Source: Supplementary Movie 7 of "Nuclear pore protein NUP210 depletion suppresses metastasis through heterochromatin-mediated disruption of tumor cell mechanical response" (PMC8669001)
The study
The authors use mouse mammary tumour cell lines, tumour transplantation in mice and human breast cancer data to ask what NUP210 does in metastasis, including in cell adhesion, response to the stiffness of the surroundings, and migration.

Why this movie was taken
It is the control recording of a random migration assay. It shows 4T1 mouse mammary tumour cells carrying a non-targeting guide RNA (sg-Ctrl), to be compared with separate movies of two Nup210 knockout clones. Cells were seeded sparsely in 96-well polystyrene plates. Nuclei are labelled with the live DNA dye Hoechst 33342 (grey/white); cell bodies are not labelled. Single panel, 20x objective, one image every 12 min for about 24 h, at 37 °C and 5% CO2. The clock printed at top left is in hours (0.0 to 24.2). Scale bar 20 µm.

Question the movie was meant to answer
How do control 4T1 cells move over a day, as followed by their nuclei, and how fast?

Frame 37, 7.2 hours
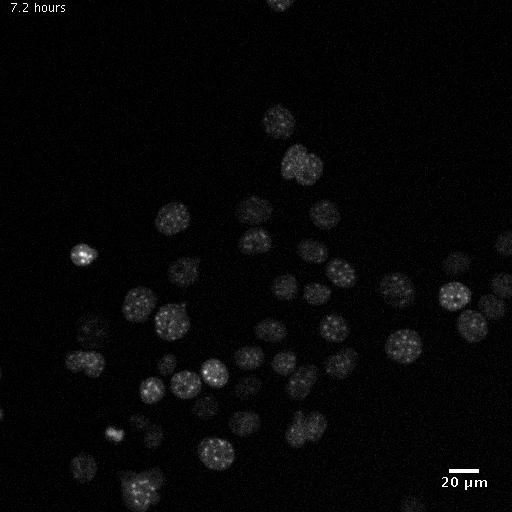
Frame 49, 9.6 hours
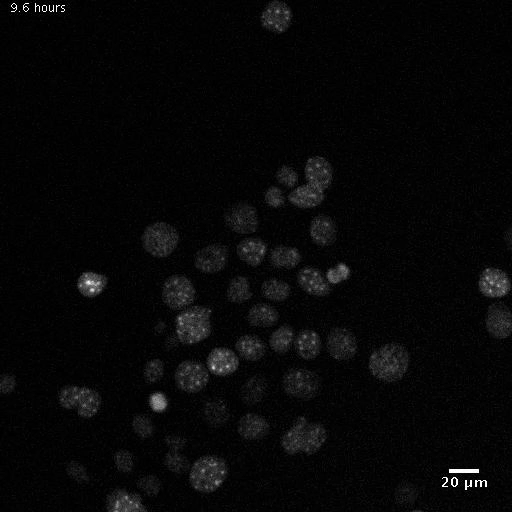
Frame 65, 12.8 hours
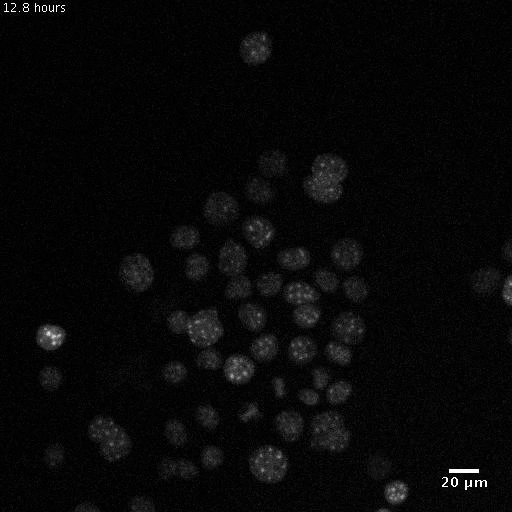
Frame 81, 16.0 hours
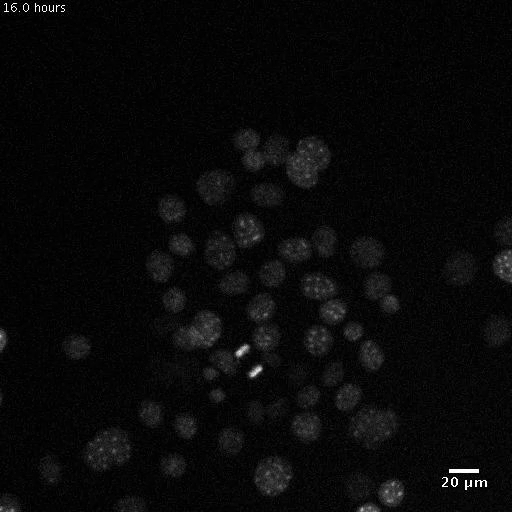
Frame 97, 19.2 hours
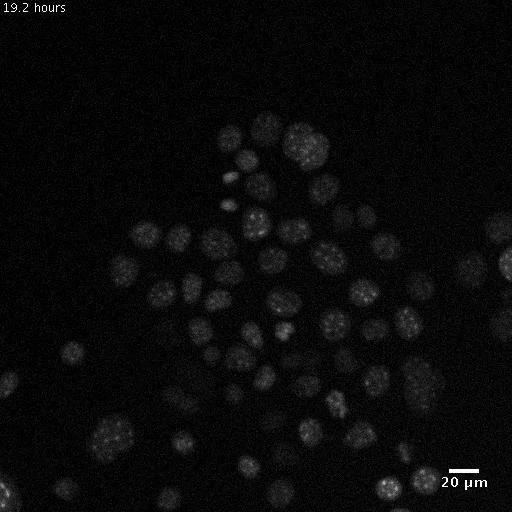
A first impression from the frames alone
A cell separated for hours returns to the group when it divides, suggesting a long hidden tether. Frames: a lone nucleus sits far beyond the upper group for hours, with roughly 70 µm to the nearest nucleus at 13.0 h. It condenses by 13.8 h, its sister sets at 14.4 h lie about 46 µm nearer, and the daughters settle against the group by 15.2 h. It is probably the top cell that crawled out of view at about 4-5 h, though identity across that gap is unproven. Inference: an unlabelled thin cytoplasmic link may have persisted across a gap that looks empty, so cells scored as scattered may still be mechanically connected.

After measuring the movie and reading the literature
One outlying cell snaps back as it divides
In one event (1 of 1 lone cell seen to divide), a mouse breast tumour cell whose nucleus sat about 70 µm from its nearest neighbour moved about 60 µm straight back to the group in some 36 minutes as it entered division; a thin tether of the sort known in these cells could explain it but could not be seen.

What is not shown comes first: no cytoplasmic link can be seen or cut in a movie of stained nuclei, so the cause is inferred, and the long return was seen once (1 of 1 lone cell that divided).

The event itself is real. A single control 4T1 nucleus sits beyond the group for hours, 73 µm from its nearest neighbour at 13.0 h and 68 µm at 13.6 h. Over f40-69 it never moves more than 5.6 µm between frames. Between 13.6 and 14.2 h it travels 61 µm, in steps of about 19, 28 and 15 µm, straight toward the nearest nucleus and equally toward the group's centre. The first moving frame is the first condensed one; the second is metaphase, the third anaphase. The daughters stay. Neighbours hold still and frames are not spliced. It is very probably the top cell that crawled off, out of view for one or two frames. It had crept back about 34 µm in interphase, so returning does not need division, but it was moving outward again before it condensed.

A smaller form may be common at the rim. Four rim cells picked by eye jump inward, three of them by about 26 to 31 µm. In an automated survey without the lone cell, 7 of 9 control edge mitoses moved inward against 6 of 12 interior ones, which is not a significant difference. Five of 9 exceeded the edge 95th percentile, of which I trust three; one exceeded the 99th; two moved outward. The two rim cells measured point 30 and 50 degrees off their nearest nucleus. In the knockouts 6 of 6 were inward, but only 3 of 6 beyond the 95th percentile, and neither movie has a comparable lone division.

The natural reading joins known facts. Sparse 4T1 cells are already reported to be linked by E-cadherin-anchored tethers about 20 to over 100 µm long, and about half complete a departure-return cycle. Mitotic cells weaken matrix adhesion and strengthen adhesion to neighbours, and edge retraction sets the spindle axis, as fits the sisters separating along the path. A stretched cell with one surviving anchor should collapse onto it. Whether that anchor was a neighbour or the plate beside it cannot be settled.

Fig. 7f and the source passages read do not report this. The reader's idea that scattered-looking cells remain linked is published for this line; only the timing with mitotic entry, in one cell, is left as new. Phase contrast of dividing outliers, with E-cadherin knockdown, would decide it.

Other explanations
1. Ordinary rounding of one very elongated cell whose tail is stuck to the plate near the group, no cell-cell tether. For: rim cells tend to retract inward (7 of 9), not specially toward the nearest nucleus (50 and 30 degrees off in the two measured). Against: the lone cell stops beside, and in line with, the nearest nucleus, though the group centre lies on the same line. Not excluded; about 30%.
2. Active crawl that happened to coincide with division. For: about 34 µm of slow return in f49-63, and crawling return of tethered 4T1 cells is published. Against: outward bound before f69; steps 19, 28 and 15 µm against at most 5.6 before; the fastest step ends in a metaphase plate. About 8%.
3. Detached rounded cell carried by medium flow. For: mitotic cells are loosely held. Against: no shared movement of other cells, stops beside the group, daughters stay. About 5%.
4. Mistaken identity, stage drift or splice. Against: static neighbours, uniform frame differences. About 2%.

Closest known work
Nearest: PMC5862898 (opened), same cell line, sparse culture. E-cadherin-dependent tethers about 20 to over 100 µm long, 20-200 nm wide; of over 100 followed, about 50% completed a departure-return cycle. Same: hidden links, restrained departure, return. Left as new: only the coincidence of a fast return with mitotic entry, seen once; the passages read describe return by a reversed lamellipodium with similar extension and shortening rates and do not mention mitosis as trigger. Its movies and figures were not viewed.
PMC10104879 (opened): mitotic cells weaken cell-matrix and strengthen cell-cell adhesion. A possible mechanism; force spectroscopy, no long displacement.
PMC4910015 (opened): edge retraction in rounding sets the spindle axis. Same: division along the retraction axis; no group.
PMC7614879 (opened): retraction fibres and memory of the mother footprint; no return to neighbours.
PMC7423972 (abstract only): review of mitotic rounding.

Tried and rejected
Gap averaging, including f60-69 registered on the nucleus: the central band is slightly above the left flank in most rows but not consistently above the right; no trace, and uninformative for an unlabelled tether. Possible recoil of the lone cell when the second top cell divided (it moved about 6 µm outward, f45-47): within reach of ordinary steps, not used. An absolute-brightness mitosis detector missed most mitoses and found none in the knockouts; replaced by one using each nucleus's own history. That survey leaves out the lone cell, is not hand-curated, can stop at first condensation and contains some wrong links; f120 and two small KO-N13 objects (f48, f63) may not be mitoses. Searches for dividing leader cells pulled back into a cluster found no direct report.

